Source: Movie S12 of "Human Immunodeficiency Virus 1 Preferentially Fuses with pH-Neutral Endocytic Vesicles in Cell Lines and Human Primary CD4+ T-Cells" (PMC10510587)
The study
The authors label HIV-1 pseudoviruses with three fluorescent markers and track single particles in living HeLa-derived cells, a CD4+ T-cell line and primary human CD4+ T-cells, to find where the virus fuses.

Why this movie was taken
It is one example from the T-cell line CEM.NKR-CCR5.Luc (CEM-CCR5), which stably expresses CCR5. Particles carry the JRFL Env (JRFLpp). Red: iCherry from Gag-iCherry, a viral content marker that is released into the cytoplasm if the virus fuses. Green: EcpH-ICAM1, a pH sensor on the viral surface, quenched at low pH. Blue: DiD, a lipid dye in the viral membrane, which would be strongly diluted in the plasma membrane but stay punctate in an endosome. Virus was bound in the cold, then entry was started by warming to 37 °C. Confocal maximum projections of 8-12 planes, one stack every 18-35 s (exact interval for this movie not stated). Single panel; printed clock in minutes; scale bar 2 µm. A white arrow marks the particle of interest.

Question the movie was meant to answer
Does each of the three signals of the marked particle change over time, and how does the particle move?

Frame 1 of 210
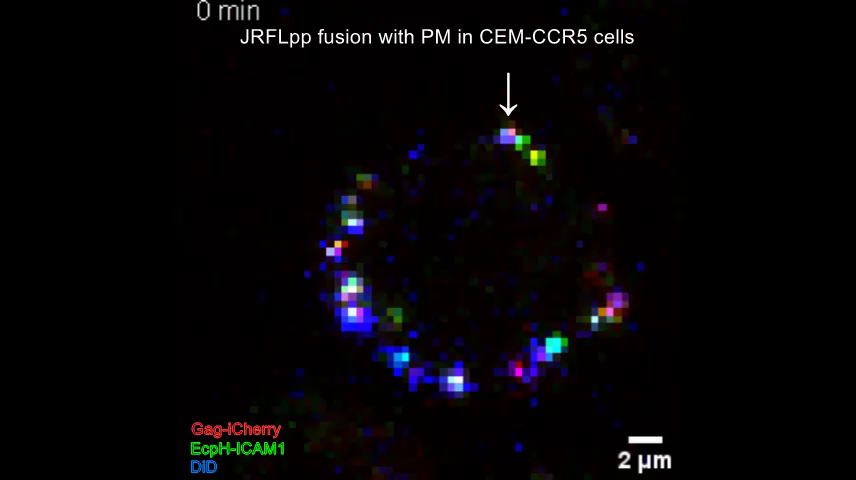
A CD4+ T cell is carrying HIV-1 pseudoviruses on its surface, held there before entry has had time to proceed. JRFL Env binds CD4 and then CCR5, which triggers gp41 to refold and merge the viral membrane with a cell membrane. That membrane could be the plasma membrane or, after uptake, an endosome's, and the three labels should tell these apart. Fusion should release iCherry through the pore. EcpH-ICAM1 should dim if the particle sits in an acidifying compartment. DiD should dilute away in the large plasma membrane but stay punctate in a small endosome.

At 0 min the particles trace the outline of a round cell roughly 18 µm across, and its interior is nearly empty, as expected when cold binding allows attachment but blocks endocytosis and fusion. Many particles combine signals, but in unequal proportions, so labelling varies between virions and some probably lack a marker.

The marked particle lies at the cell edge with clear DiD and iCherry and some EcpH-ICAM1, so its content appears to be still inside. EcpH-rich particles sit right beside it and could confuse its EcpH signal. The printed title gives the authors' conclusion, plasma membrane fusion; this frame alone shows only a bound, apparently intact particle.

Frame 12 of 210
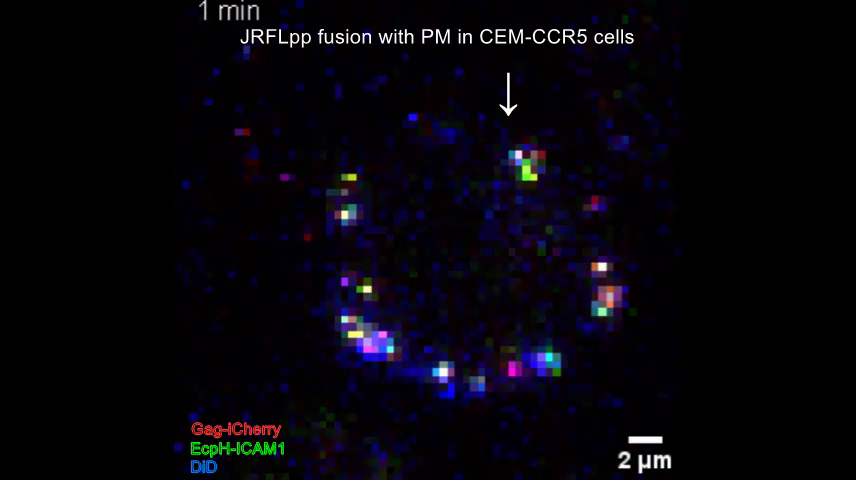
Within the first minute of warming, the marked virus still looks unfused. The spot best matching it keeps iCherry, EcpH-ICAM1 and DiD signal, and their changing balance amounts to flicker rather than lasting loss. It therefore shows no content release, acidification or lipid dilution. It has shifted roughly 1 µm inward with its EcpH-rich neighbours, which still crowd it. Because this small group moves together, local membrane movement or cell deformation is a likelier cause than directed transport of one virion, though a projection cannot exclude shallow uptake.

Elsewhere, virions rearrange along the rim: a cluster on the flank opposite the marked particle slides and reshapes, while other spots barely move. Bound viruses probably ride on mobile receptors and a cell surface that is moving again. The interior still lacks clear puncta, so there is no obvious bulk endocytosis. The faint DiD-channel haze is about three times stronger over the cell than outside it, so it may include cell autofluorescence or stray dye in cell membranes. It rises about fourfold between the first two stacks both over and outside the cell and then holds steady, so it is not evidence of viral dye spreading by fusion.

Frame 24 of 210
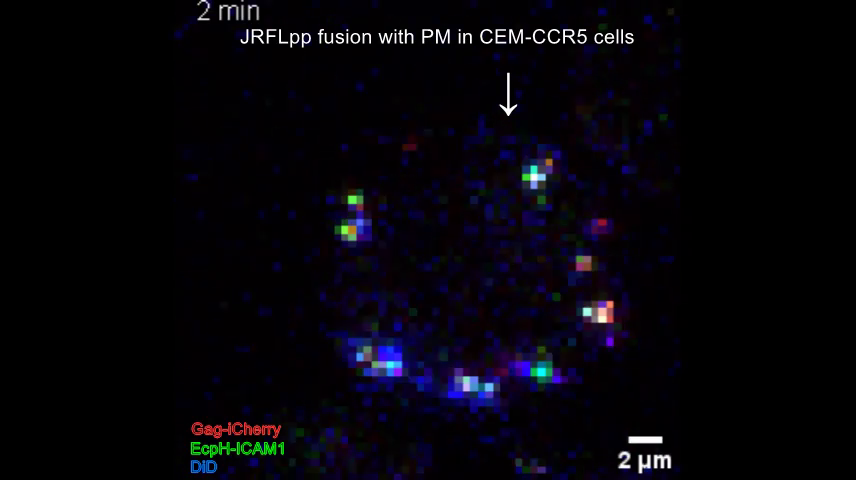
The marked virus still appears unfused about 2 min after warming. Its best-matching spot keeps iCherry, EcpH-ICAM1 and DiD together, so there is no convincing content release, acidification or lipid dilution. Its EcpH-rich neighbour has closed in until the two overlap, and an iCherry-rich spot sits just outside, so one particle's iCherry and EcpH signals are hard to isolate.

The marked group moved about 1-1.5 µm toward the cell centre, but spots on both flanks moved roughly 1 µm in the same direction, and those on the far edge somewhat less. Much of this motion is therefore probably the whole cell shifting or deforming, or stage drift, rather than uptake of this virion.

Individual virions also rearrange on the surface: two particles on one flank meet and partly separate, and the neighbouring cluster compacts. An iCherry/DiD-rich spot on the far edge loses much of its iCherry late in the interval. That could be content release, but focus change or movement among crowded neighbours fits equally well.

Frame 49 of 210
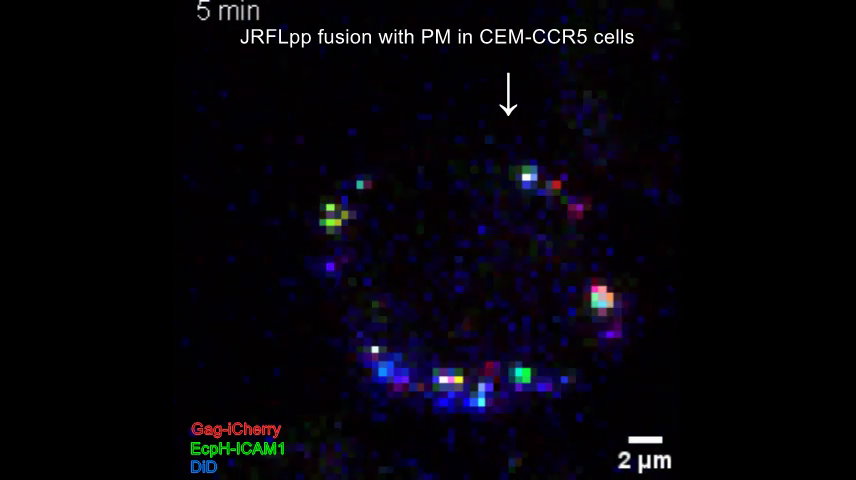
The marked virus still looks unfused 5 min after warming, so Env engagement or gp41 refolding has not yet produced a detectable fusion. Its best-matching spot stays punctate at the rim with iCherry, EcpH-ICAM1 and DiD. iCherry weakens briefly late in the interval but then returns, arguing against content release. The adjacent iCherry-rich particle has separated along the cell edge, so it interferes less, though the EcpH-rich neighbour may still overlap.

The marked virus moves only about 0.5 µm net, in the same direction as many rim particles, which fits cell shifting or deformation better than uptake. The flank viruses continue to regroup. A dim iCherry punctum, sometimes with DiD, now appears inside the cell outline at about 3 min and recurs in nearly every stack, wandering by 1-2 µm. It is either an early internalised virion or one on the upper or lower surface; the projection cannot tell which.

One virion on the near flank disappears early, losing all its visible signals together; focus change, detachment or merging explains this better than selective iCherry release. On the far edge, iCherry reappears where I earlier considered content release, making crowding or focus the likelier explanation.

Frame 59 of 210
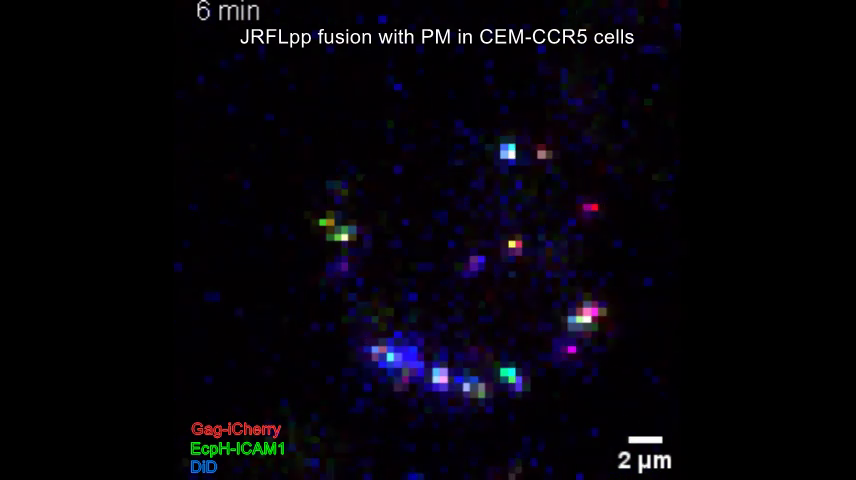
The marked virus still looks unfused at 6 min: the spot that best continues its track keeps DiD, EcpH-ICAM1 and iCherry together. iCherry dips early, then returns, so its content is probably still inside. Persistent EcpH signal gives no sign of acidification, and punctate DiD none of lipid dilution.

The virus and its iCherry-rich neighbour move about 2 µm outward, mostly late in the interval, while the cluster on the near flank shifts inward and toward the far edge. Such opposed motion rules out stage drift as the sole cause and favours T-cell deformation, perhaps a local protrusion carrying bound virions with it.

Two puncta now lie within the cell outline: a bright iCherry spot that appears at 6 min and then also shows EcpH signal, and a dimmer DiD/iCherry spot that may continue the faint interior punctum seen since 3 min. Neither can be traced in from the rim, so they may sit on the upper or lower surface and have entered the imaged planes; endocytosis remains possible, but EcpH in the brighter one argues against strong acidification.

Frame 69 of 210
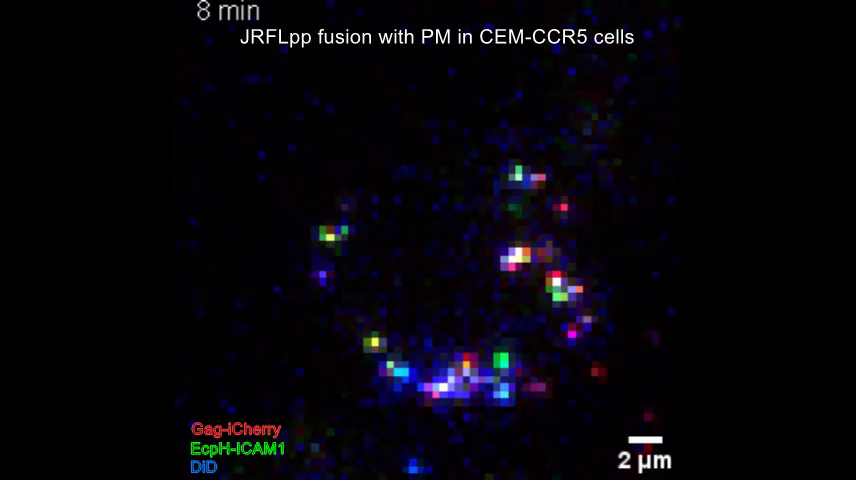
At 8 min the marked virus still gives no convincing sign of fusion or acidification. The spot that best continues its track, beside its iCherry-rich neighbour, stays punctate for DiD and keeps EcpH-ICAM1. Its iCherry looks weaker at the end, but similar dips have recovered before, and the neighbour now nearly touches it. After a slight outward step, the pair drifts steadily inward by about 1.5 µm.

The near-flank viruses also move inward by 1-2 µm, while those on the opposite flank stay almost put. Local retraction of the T cell, probably reversing the earlier protrusion, explains this better than uptake of one virion.

Of the two interior puncta, the dim DiD/iCherry one seems to brighten, ending strong in all three signals, while another spot appears between it and the near flank. Merging or a focus change could explain the gain; its EcpH argues against strong acidification. The DiD-rich patch on the far edge breaks into separate puncta, which fits particle rearrangement and is not clear lipid dilution.

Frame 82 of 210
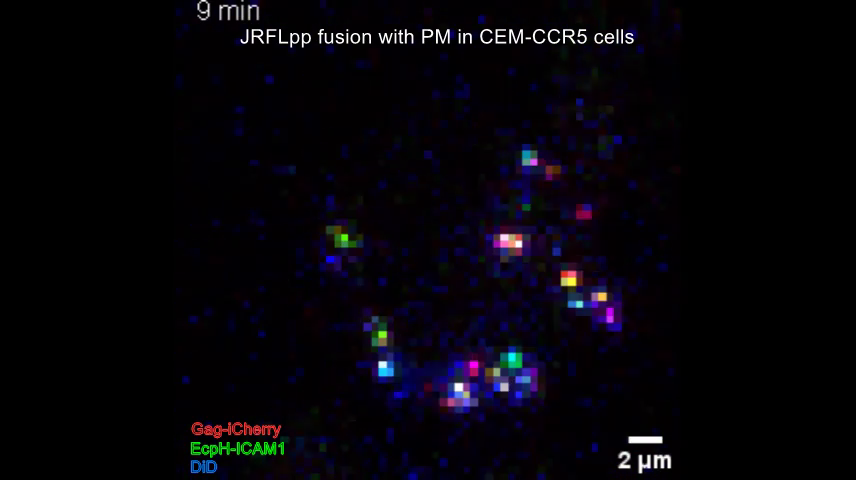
The marked virus still appears unfused at 9 min. Its best-matching spot keeps punctate DiD and clear EcpH-ICAM1, so neither lipid dilution nor acidification is evident. iCherry looks strong again early in the interval, supporting the view that the earlier dip was not content release. It is weak again at the end, but this is still within its usual fluctuation.

The virus and its iCherry-rich neighbour move about 1 µm outward, undoing much of the previous inward drift, while the near-flank viruses move outward by up to roughly 2 µm. The T-cell surface is probably extending again locally and carrying bound virions with it.

The bright interior punctum shifts about 1 µm toward the marked virus's side, and its balance tilts toward iCherry and DiD. Mild acidification is possible, but EcpH persists and neighbouring particles may contribute. On the far edge, the DiD-rich band again resolves into discrete puncta, which fits virion rearrangement better than dye spreading.

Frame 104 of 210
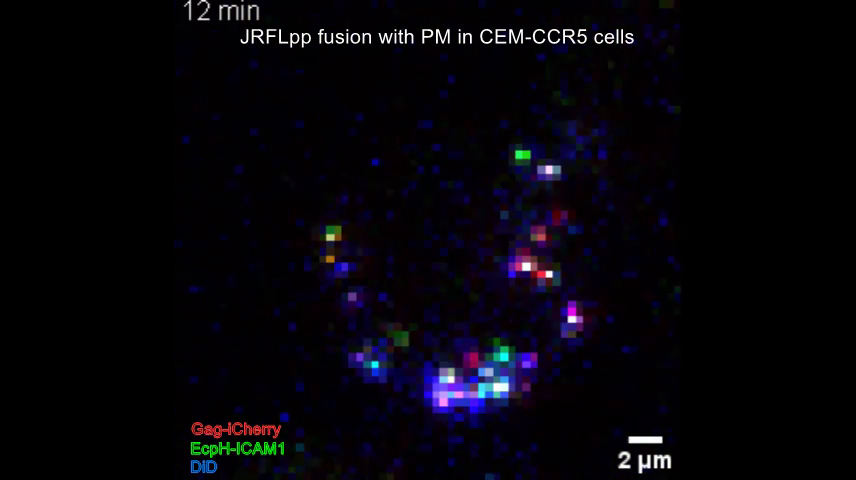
The spot on the marked virus's track changes lastingly here, but its signals seem mainly to change places. Late in minute 9, with its neighbour only about 1 µm away, it loses about two-thirds of its iCherry within one stack while DiD stays. One stack later DiD falls to about a third, and EcpH-ICAM1 stays bright. Alone, this would fit content release and lipid dilution at neutral pH, as in plasma membrane fusion; in this study's isolated example from HeLa-derived cells, EcpH-ICAM1 likewise stays punctate while iCherry and DiD fall together. Here, however, the neighbour gains at the same step: DiD about threefold, EcpH about twofold, and some iCherry. The pair's summed DiD hardly changes and its iCherry falls by only about a fifth. A virion carrying DiD, iCherry and some EcpH, like the one marked at 0 min, has probably left the EcpH-rich virion that overlapped it and joined the neighbour. Fusion coinciding with another virion's arrival is not excluded.

The T cell's near flank draws inward by 1-2 µm, and an iCherry-rich virion there probably joins the interior punctum, which shifts about 1.5 µm toward the far edge. Far-edge virions repeatedly bunch into a DiD-rich band and separate, ending densely packed; this favours membrane-driven clustering over fusion.

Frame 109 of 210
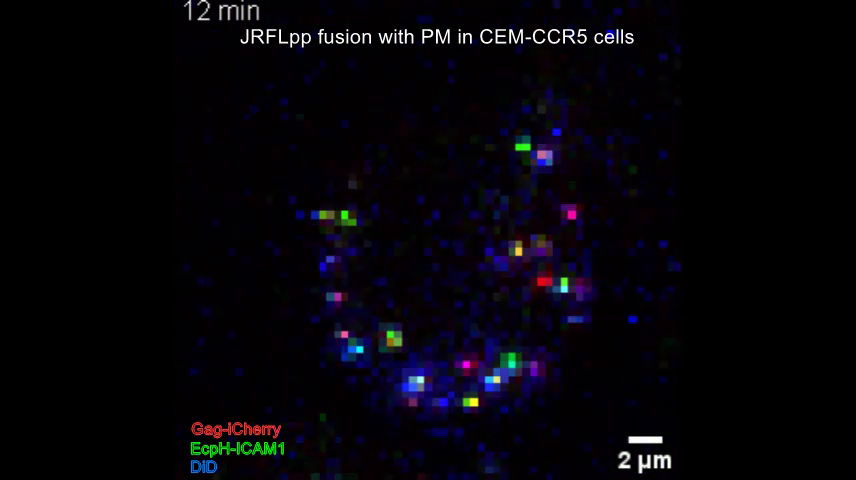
The marked virus's state remains unresolved, and no new fusion step is evident within this part of minute 12. The pair at its old track persists: one punctum stays EcpH-bright with little iCherry or DiD, while its neighbour dims and partly recovers but keeps iCherry and DiD. The stable contrast rules out a momentary flicker, yet either could be the marked virion, so content release or a swap of places both remain possible. Bright EcpH still argues against acidification. The pair ends roughly 0.5-1 µm outward, probably carried by the cell surface.

The interior cluster comes apart into an iCherry/EcpH spot, an iCherry-rich spot and an EcpH/DiD spot. The earlier "joining" there was therefore probably crowding of separate virions, and the resulting colour changes say little about fusion. The far-edge DiD band similarly loosens into dimmer, separate puncta, again fitting rearrangement on a deforming T cell; focus change may explain the dimming. A DiD/iCherry virion on the near flank moves outward, then fades in both signals, which does not suggest selective content release.

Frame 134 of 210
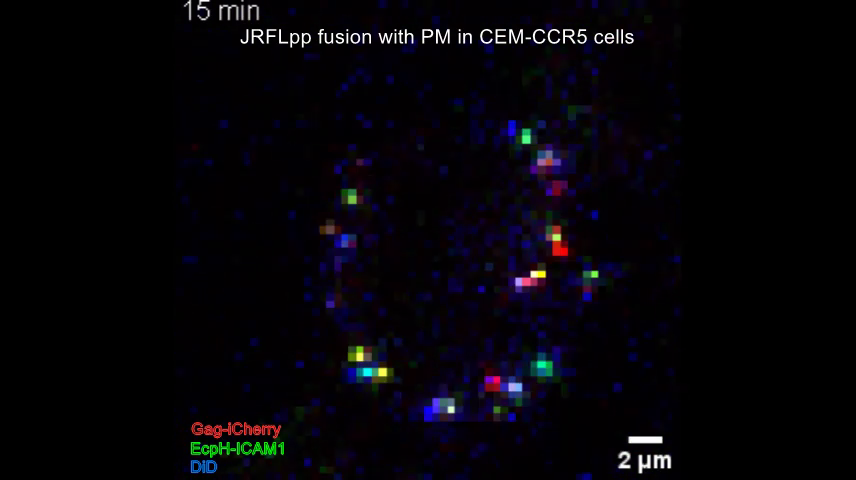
By 15 min a swap looks likelier than fusion. The neighbour lies up to about 2.5 µm from the EcpH-bright punctum around 13-14 min and then resolves into two spots: one with DiD, EcpH and some iCherry, and one rich in iCherry. That is how the original neighbour and a still fully labelled marked virion would look, although an unrelated newcomer fits too. The EcpH-bright punctum has stayed low in iCherry since about 10 min. Its DiD is mostly low, rising for one stack at 14 min and less strongly at 15 min, when a separate DiD spot sits alongside and may supply it. The punctum could therefore be a virion that carried little iCherry and DiD from the start; if it is the marked one, the iCherry loss would fit content release. EcpH dims around 15 min and returns, so lasting acidification is unlikely. The pair stays near the rim with little net movement.

Elsewhere the T cell carries virions with its moving surface: far-edge and some near-flank particles end about 1-1.5 µm outward. An inner EcpH/iCherry particle joins rim virions at the far edge, where the DiD-rich band forms and resolves repeatedly; this fits reversible crowding or focus change, not spreading dye.

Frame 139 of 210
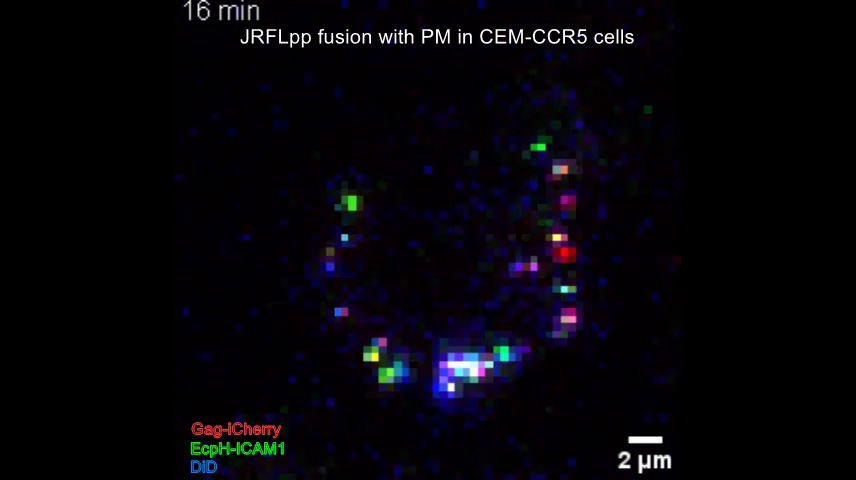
The marked virus's fate remains open, though DiD in the EcpH-bright punctum on its old track falls again: it shows weakly at first, then little at 16 min, and the DiD spot beside it is gone. Low iCherry and DiD with retained EcpH would fit fusion at neutral pH, but DiD has faded and returned here before. The neighbour keeps iCherry and some DiD and EcpH, so a swap of places still explains the pair as well or better. The pair moves together by about 1 µm along the cell edge.

The T cell retracts at several places. An outlying near-flank group comes inward by roughly 1.5 µm, and the far edge draws in by 1-1.5 µm, packing its virions into one bright cluster with all three signals. That pattern favours crowding over content release or lipid dilution.

The interior cluster abruptly loses about three-quarters of both its EcpH and its iCherry, while DiD falls less. Because iCherry fades with EcpH, acidification alone does not explain the loss; an EcpH- and iCherry-rich member has probably left focus or joined the near-flank rim, where a punctum briefly brightens.

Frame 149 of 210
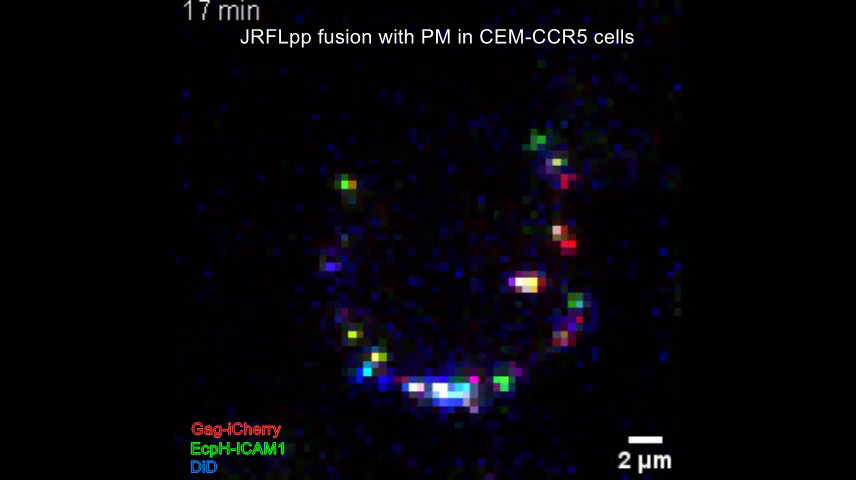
At 17 min the marked virus shows no new, lasting fusion step, and its identity is still unresolved. The EcpH-bright punctum on its old track stays low in iCherry. It dims by the end, which may be focus or the start of acidification; a single late dip cannot tell. Its neighbour stays punctate, with DiD and iCherry rising and falling, and ends richer in EcpH. The pair swings about 1 µm outward and back, again riding on the T-cell surface.

The interior cluster regains bright EcpH alongside iCherry and DiD within about one stack and keeps it, so its earlier EcpH loss was probably not acidification. An EcpH/iCherry punctum leaves the nearby rim as the signal returns, so one member probably moved out and back, though refocusing is possible.

The far edge extends by 1-1.5 µm, undoing its retraction. Its packed viruses scatter into separate puncta, then line up again as a bright DiD-rich band, further evidence of reversible crowding without lipid dilution.

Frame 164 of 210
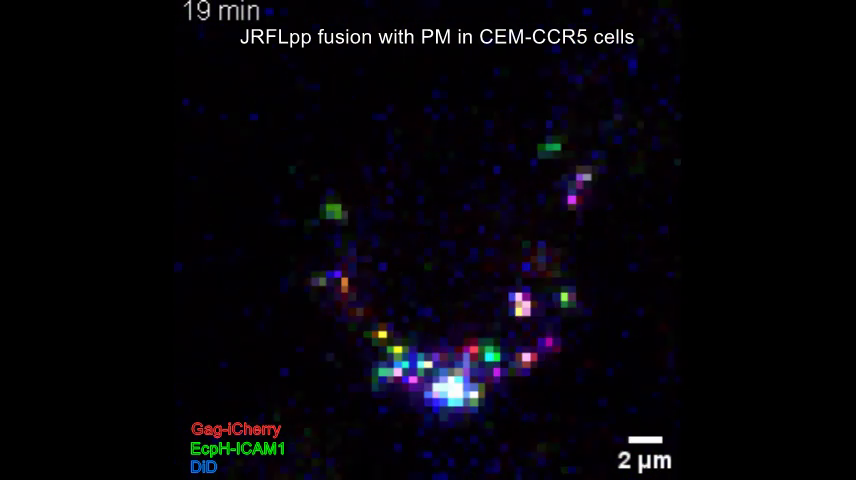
The marked virus still shows no new fusion step at 19 min. The EcpH-bright punctum on its old track brightens again at 18 min, with some DiD, so its late dip at 17 min was probably not acidification. iCherry stays low, and the neighbour keeps iCherry and DiD, so content release versus a swap of places remains unresolved. Both swing outward by about 1.5 µm and return, as passengers on the T-cell surface would.

The far-edge band breaks into dim, separate viruses by 18 min, then these suddenly bunch into a bright cluster with all three signals. Virions on both lower flanks draw inward too, so the cell outline tapers there. Cortical contraction probably gathers the particles, perhaps at a uropod-like tail; the returning DiD argues against lipid dilution.

One near-flank iCherry-rich group loses EcpH, then most iCherry. It also blurs, so defocus or separation fits better than acidification followed by fusion. The interior cluster briefly splits but keeps EcpH.

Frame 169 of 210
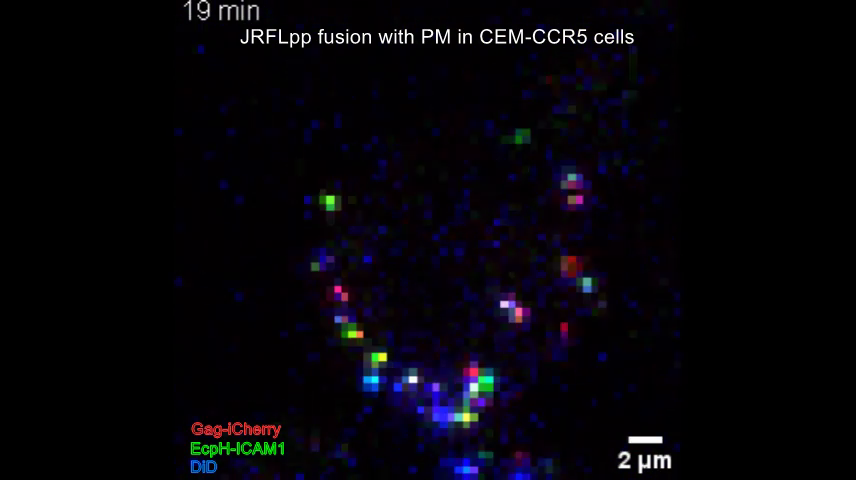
The marked virus's fate is still unresolved, but the EcpH-bright punctum on its probable track now moves on its own. In two steps it slides about 2 µm, mostly along the cell edge and only slightly inward, while the neighbour, split into an EcpH/DiD spot and an iCherry-rich one, moves much less. It also ends dimmer, with almost no iCherry or DiD. Sideways motion of this kind fits diffusion over the T-cell surface better than uptake; focus change could explain the dimming, and persistent EcpH makes strong acidification unlikely.

The T cell relaxes its earlier contraction: virions on both lower flanks move outward by about 1 µm or more, and the far edge extends similarly. Its bright cluster thins, then abruptly resolves into separate puncta within a DiD-rich band, again favouring reversible crowding. The blurred near-flank iCherry group sharpens, supporting defocus earlier rather than content release.

The interior cluster splits and ends with less EcpH, but such dips have recovered before. DiD-rich spots appear beyond the far edge, perhaps on another cell or a thin tail.

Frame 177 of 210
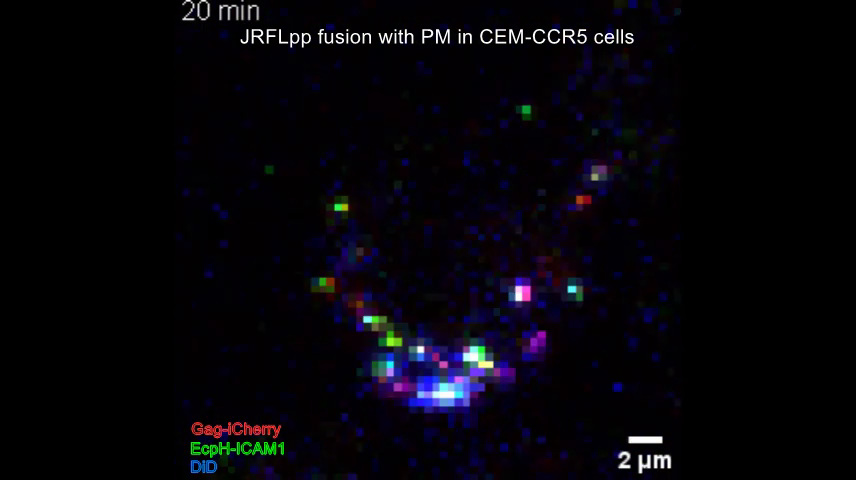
The marked virus's fate is still unresolved. The EcpH-bright punctum on its probable track turns from sliding along the edge to moving outward by about 2 µm, then slips partly back. This favours carriage on the T-cell surface over committed uptake. A small DiD signal coincides with it for a single stack midway and is gone by the end, too briefly to show whether its own dye returned or another DiD spot passed by. iCherry stays low, and persistent EcpH, though dim at the end, argues against strong acidification. The neighbouring pair also shifts outward, still carrying iCherry.

The T cell contracts again at its far end. Virions on the flank opposite the marked particle draw inward by about 1 µm late on, and the far edge retracts similarly. Its DiD-rich band thins, then abruptly becomes a bright cluster with all three signals just as the DiD spots beyond it vanish. A retracting tail could have delivered them, though defocus is possible.

The interior cluster regains EcpH midway, so its earlier dip was not lasting acidification, although the signal falls again by the end. The near-flank iCherry spot blurs again, consistent with defocus.

